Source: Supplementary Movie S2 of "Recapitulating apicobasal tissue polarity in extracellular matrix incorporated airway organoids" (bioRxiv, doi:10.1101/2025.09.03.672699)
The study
The authors combine human bronchial epithelial cells (1,000 per organoid) with microparticles of decellularized human airway matrix, differentiate them for about three weeks into organoids intended to have the apical, ciliated side facing outward, and test their cell types, ciliary function and tolerance of freezing.

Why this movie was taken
It belongs to a set (S1-3) for a label-free assay of ciliary function at the level of the whole organoid. Mature organoids (day 21-28) lie in medium in a flat-bottom well, without hydrogel, and several are filmed together in transmitted light. There is no fluorescent marker. Coloured lines are drawn by tracking software, one per organoid, and mark the path of its centre; the colour has no biological meaning. The movie has no caption: these are probably untreated controls, perhaps from one of three matrix donors, but this is not stated. Single panel; the printed clock (min:s) runs from 00:01 to 05:00, about 1 s per frame. The scale bar is unlabelled in the frames.

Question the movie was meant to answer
What, if anything, does each organoid do on the flat surface over 5 min, and do the organoids differ from one another?

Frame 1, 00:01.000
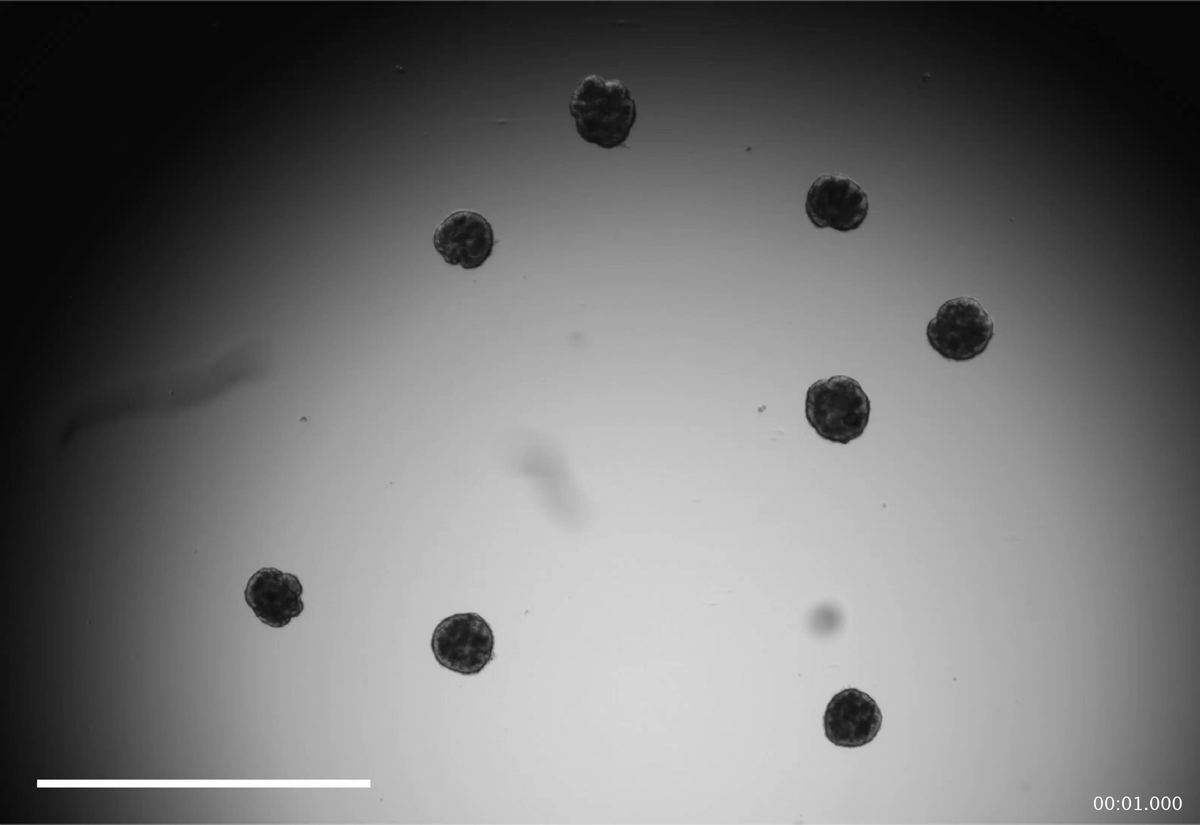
Eight airway organoids rest separately on the well floor, each a compact ball grown from about 1,000 bronchial epithelial cells packed with particles of airway matrix. Each has a thin, paler, sharply bounded rim, probably the surface epithelium, around a dense core where stacked cells and perhaps matrix block the light. Several are nearly round, while others are notched or lobed, so they already differ in shape.

In airway epithelium generally, multiciliated cells carry hundreds of motile cilia whose dynein-driven strokes, roughly 10 per second, push fluid and mucus along the surface, while basal cells renew the layer and secretory cells make mucus. If the cilia face outward on an unanchored organoid, the same beating pushes against the medium and the floor and can move the whole body. At this scale viscosity dominates, so motion needs continuous thrust. An uneven or coordinated ciliary pattern should give net travel or spin; sparse, inward-facing or mutually cancelling cilia should give little. The assay therefore reads summed ciliary output, not individual beats, which neither this magnification nor one frame per second can resolve.

No paths have been drawn yet, and a single frame cannot show whether any organoid is moving. Independent paths would favour ciliary propulsion; a shared drift would suggest flow in the medium.

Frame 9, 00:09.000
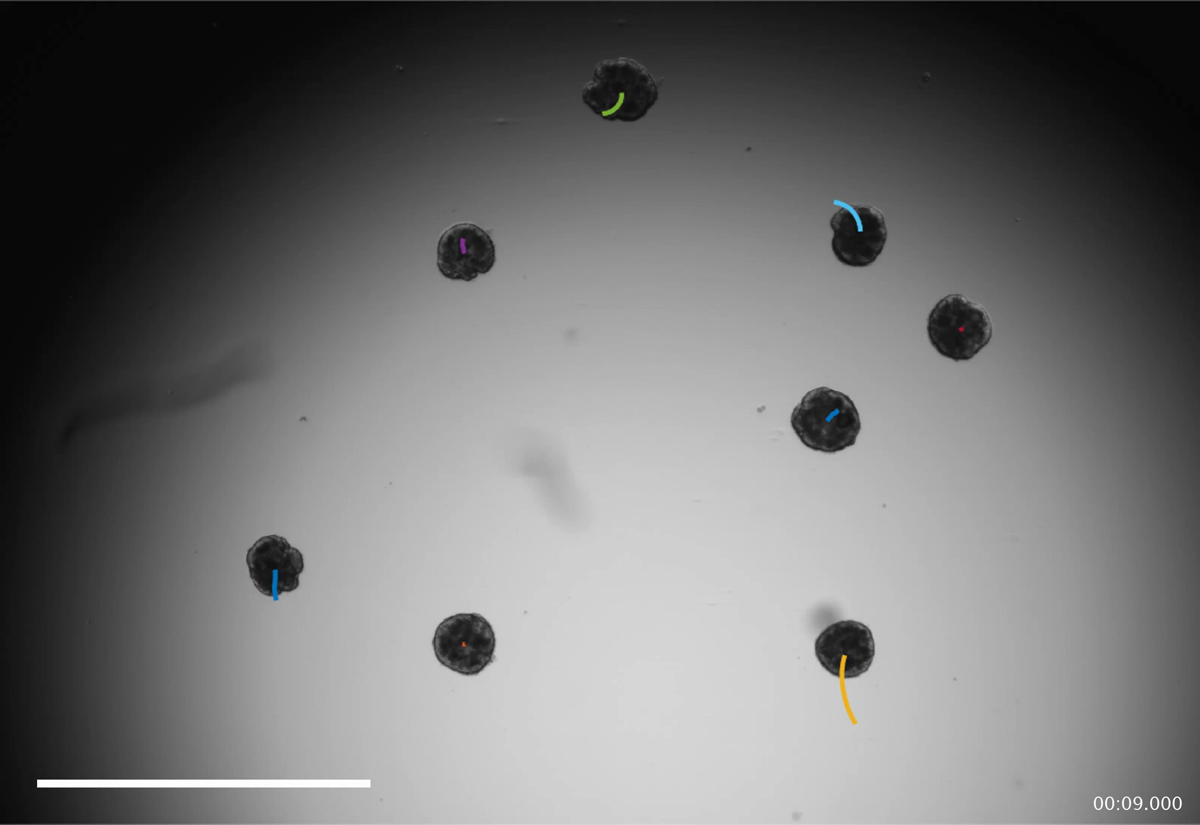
The organoids are propelling themselves, and unequally. The fastest travels slightly more than its own diameter in 8 s, five others cover about a sixth to over half of theirs, and two barely shift their centres. Travel begins at once, as expected if the cilia are already thrusting when filming starts. Neighbours head in different, even opposite, directions, which argues against bulk flow or a tilted floor; specks on the floor also stay put, though they may be stuck.

In two notched organoids the notch swings round as the body moves, and each path bends the same way as its body turns: one counterclockwise, the other clockwise. This suggests thrust fixed to the body, probably from unevenly distributed or oriented outward-facing cilia that produce both push and torque. The organoid whose notch turns only about 20° travels almost straight.

One of the two that stay in place is far from idle: its rim swings clockwise by about 80° in 8 s. Its pushes probably nearly cancel while its torques add up, so it is not firmly stuck and path length alone underestimates its ciliary output. The other turns by only a few degrees; few outward cilia, cancelling strokes or adhesion could each explain that.

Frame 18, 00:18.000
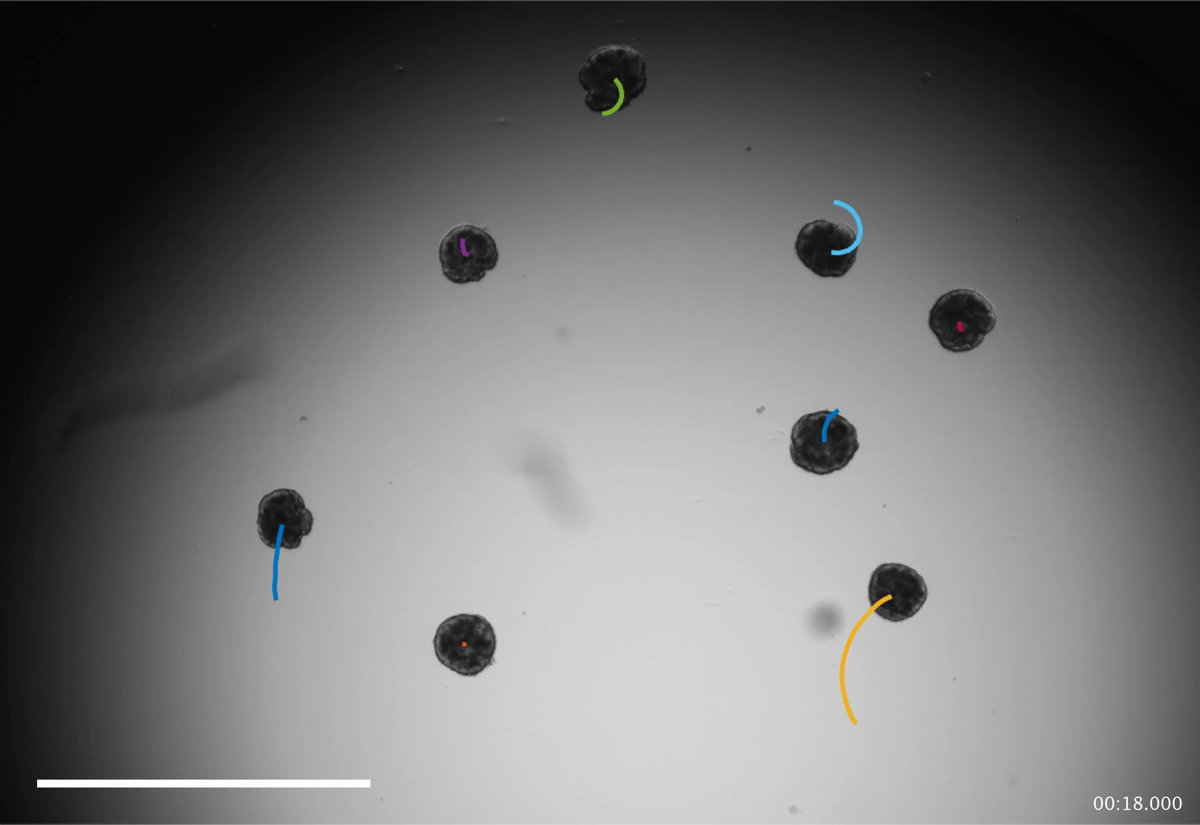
The moving organoids keep the turning senses they began with, as expected if each is driven by a body-specific arrangement of beating cilia, but not all keep their speed. The fastest still covers slightly over one diameter in 9 s, curving clockwise, and the notched clockwise turner has traced about a semicircle at near-constant speed. The notched counterclockwise turner slows to about half its initial pace while curling on, and its body turns more slowly too. The one travelling almost straight has sped up by about half and barely turns.

The in-place spinner turns clockwise by roughly another quarter-turn while its centre shifts only slightly, so its torque is steady. A slow counterclockwise organoid almost pauses, its turning falling to about half its earlier rate. Net push and torque fade together there, which fits a hold on the floor or weaker beating better than a mere redirection of thrust.

Only one organoid hardly travels or rotates, turning clockwise by a few degrees. A few out-of-focus specks creep slightly, but such weak flow cannot explain opposite turns.

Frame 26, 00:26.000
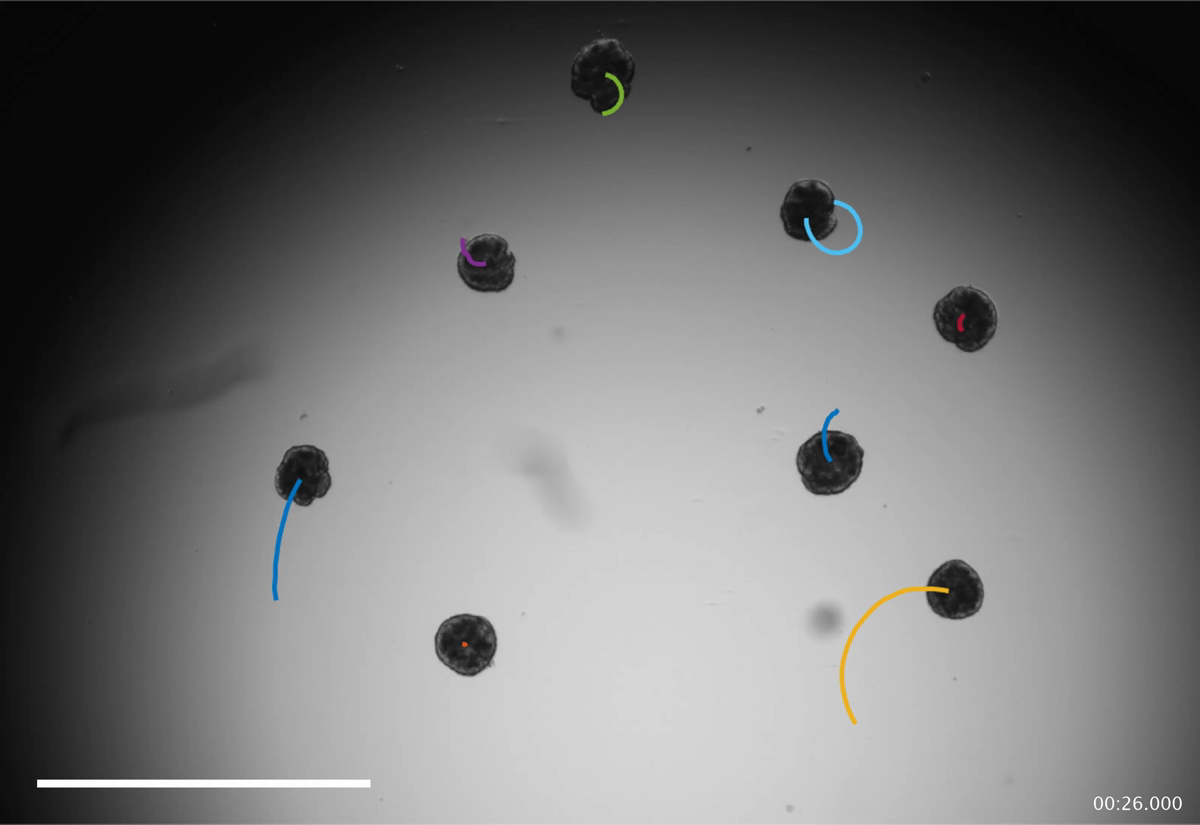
The ciliary drive is persistent in most organoids, but this interval shows it is not constant in all of them. The slow counterclockwise rotator comes out of its pause: it moves farther in these 8 s than in the previous 17, turns by nearly a quarter-turn, and a deep cleft comes into view across its face as its rim notch swings round. It is therefore probably rolling out of plane as well as turning. Rolling would bring different ciliated patches against the floor, changing net thrust without any change in beating; a change in beat or release from weak adhesion could also explain it.

The organoid I described as nearly straight has sped up further and now veers gently clockwise as its notch rotates the same way, so it carries a weak torque too.

The fastest still covers about one diameter, the tight clockwise turner has completed roughly three-quarters of a circle, and the spinner turns about a quarter-turn almost in place. One organoid keeps its centre almost fixed; its rim landmarks creep clockwise, by about 14° since the start, so it feels only a very weak torque.

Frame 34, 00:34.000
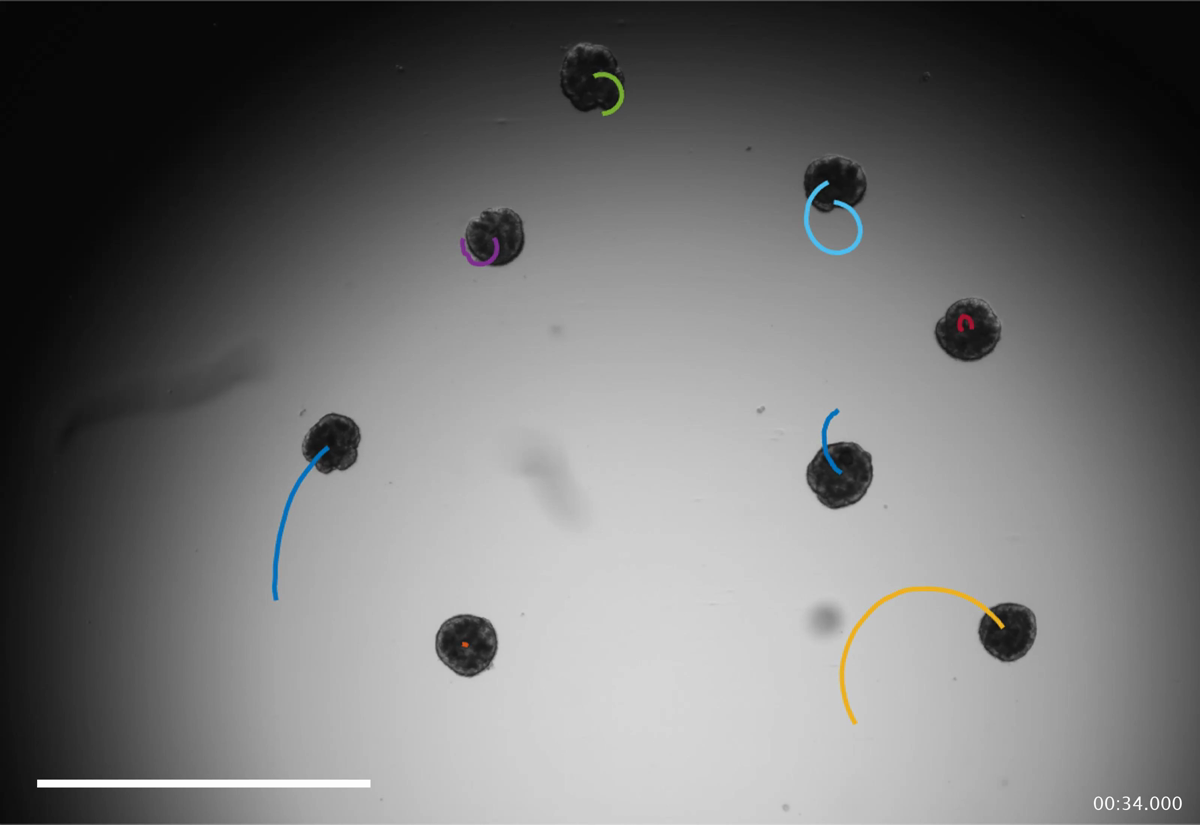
Seven of the eight organoids still clearly propel or turn themselves, and their turning senses have not reversed. Four curve clockwise and three counterclockwise, so a shared swirl in the medium cannot drive them; each body's own ciliary layout probably sets its handedness, together with which side faces the floor.

The tight clockwise turner has nearly come full circle at similar speed, but its arc has loosened and passes outside its starting point. Its thrust is therefore holding while its effective torque has probably fallen slightly, perhaps through a small tilt.

The cleft-bearing counterclockwise rotator covers about half a diameter while its notch swings round by roughly a quarter-turn. Its faster pace has lasted, which fits a new contact orientation or release from adhesion better than a momentary jolt.

The clockwise spinner's centre now traces a tiny clockwise arc, so its pushes do not cancel completely. The fastest still covers about one diameter; the nearly motionless organoid only creeps round clockwise by a few degrees.

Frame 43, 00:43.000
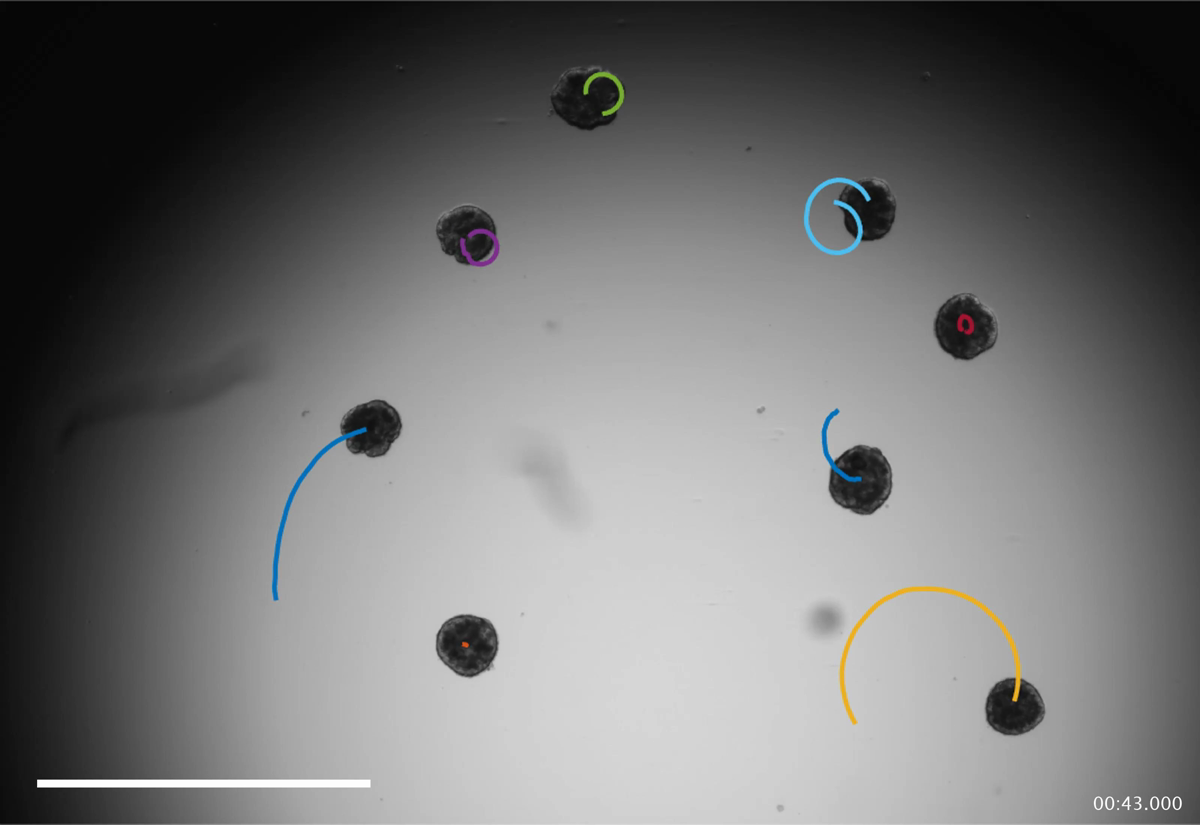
Seven organoids keep up their ciliary drive with unchanged turning senses, and several paths now close into loops, as expected when body-fixed thrust and torque stay nearly constant. The clockwise spinner's centre completes a tiny ring, about a fifth of its diameter across, and the cleft-bearing counterclockwise rotator closes a loop smaller than its own body. The tight clockwise turner is well into a second, wider loop outside the first, so its loosened arc has lasted.

The spinner and this tight turner each take roughly 35 to 43 s per loop, yet the turner travels several times farther. Their turning is therefore similar while net thrust differs, probably because the spinner's pushes cancel more completely, not because its cilia are weaker.

The fastest organoid covers about 1.3 diameters and has passed a semicircle. The formerly straight one bends more tightly clockwise without gaining speed, suggesting more effective torque, perhaps from a slight tilt. The motionless organoid remains so.

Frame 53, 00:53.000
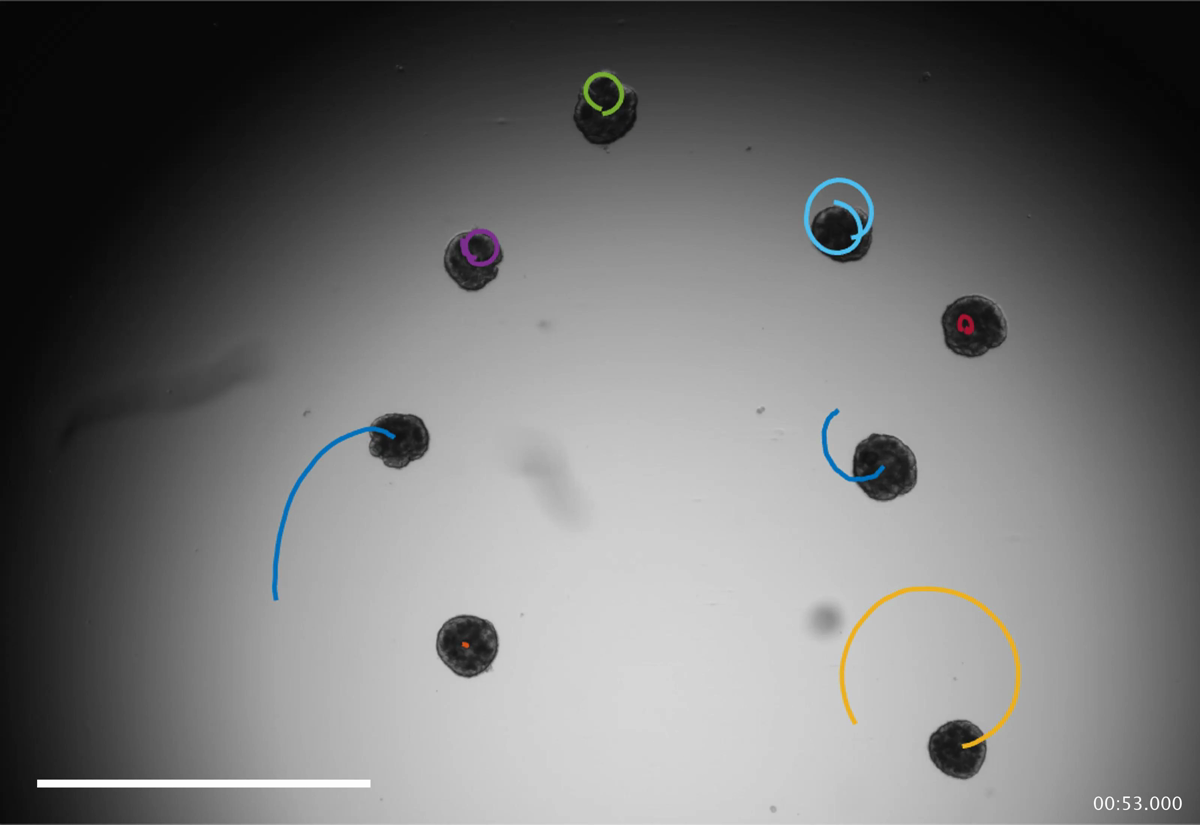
Body-fixed ciliary propulsion still accounts for most of the motion, and all seven active organoids keep their turning sense. One more counterclockwise organoid closes its first loop after about 52 s, ending almost where it began on a ring about 0.6 of its diameter across. The fastest covers about 1.2 diameters and has completed three-quarters of a circle.

The balance shifts in three others. The cleft-bearing rotator starts to retrace its own ring, but in the last few seconds its travel and turning both slow sharply. Push and torque drop together there, as a hold on the floor would produce. The tight clockwise turner slows by about a fifth while its body keeps turning at about 9° per s, so its path cuts back across its first loop; net push rather than torque has dipped, perhaps as the body wobbles against the floor. The formerly straight organoid slows to about two-thirds of its average speed while bending more tightly, as if thrust fell relative to torque; tilt, extra drag or weaker beating could each explain this. The nearly motionless organoid only creeps round a few degrees.

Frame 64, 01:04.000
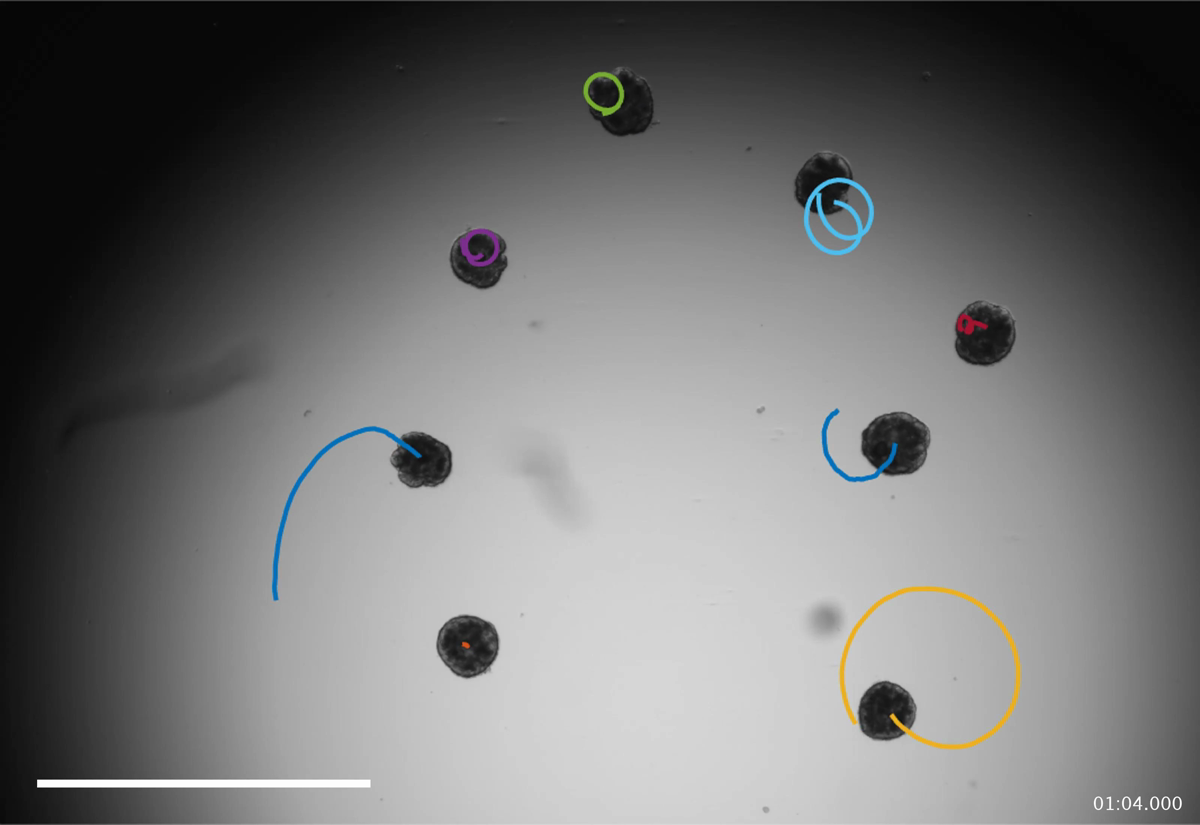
Ciliary drive persists in six organoids, while the seventh loses it almost completely. The cleft-bearing rotator's centre moves only about a tenth of its diameter, inside its old ring, and its notch turns by less than 20° where it earlier swept about 90° in a similar time. Push and torque have faded together, which fits a hold on the floor; weaker beating is possible.

The fastest covers about 1.4 diameters and has nearly closed its large loop, ending just inside its starting arc, so its push and torque have stayed almost proportional for about a minute. The notched clockwise turner also keeps travelling, and the counterclockwise organoid with the open arc advances steadily.

The clockwise spinner now leaves its tiny ring, drifting about a fifth of its diameter to one side, so its nearly cancelled pushes have become slightly unbalanced. The formerly straight organoid stays slow and straightens a little, but its notch keeps turning clockwise at about 2° per s as before, so its torque has not visibly fallen. The nearly motionless organoid creeps round a few degrees more.

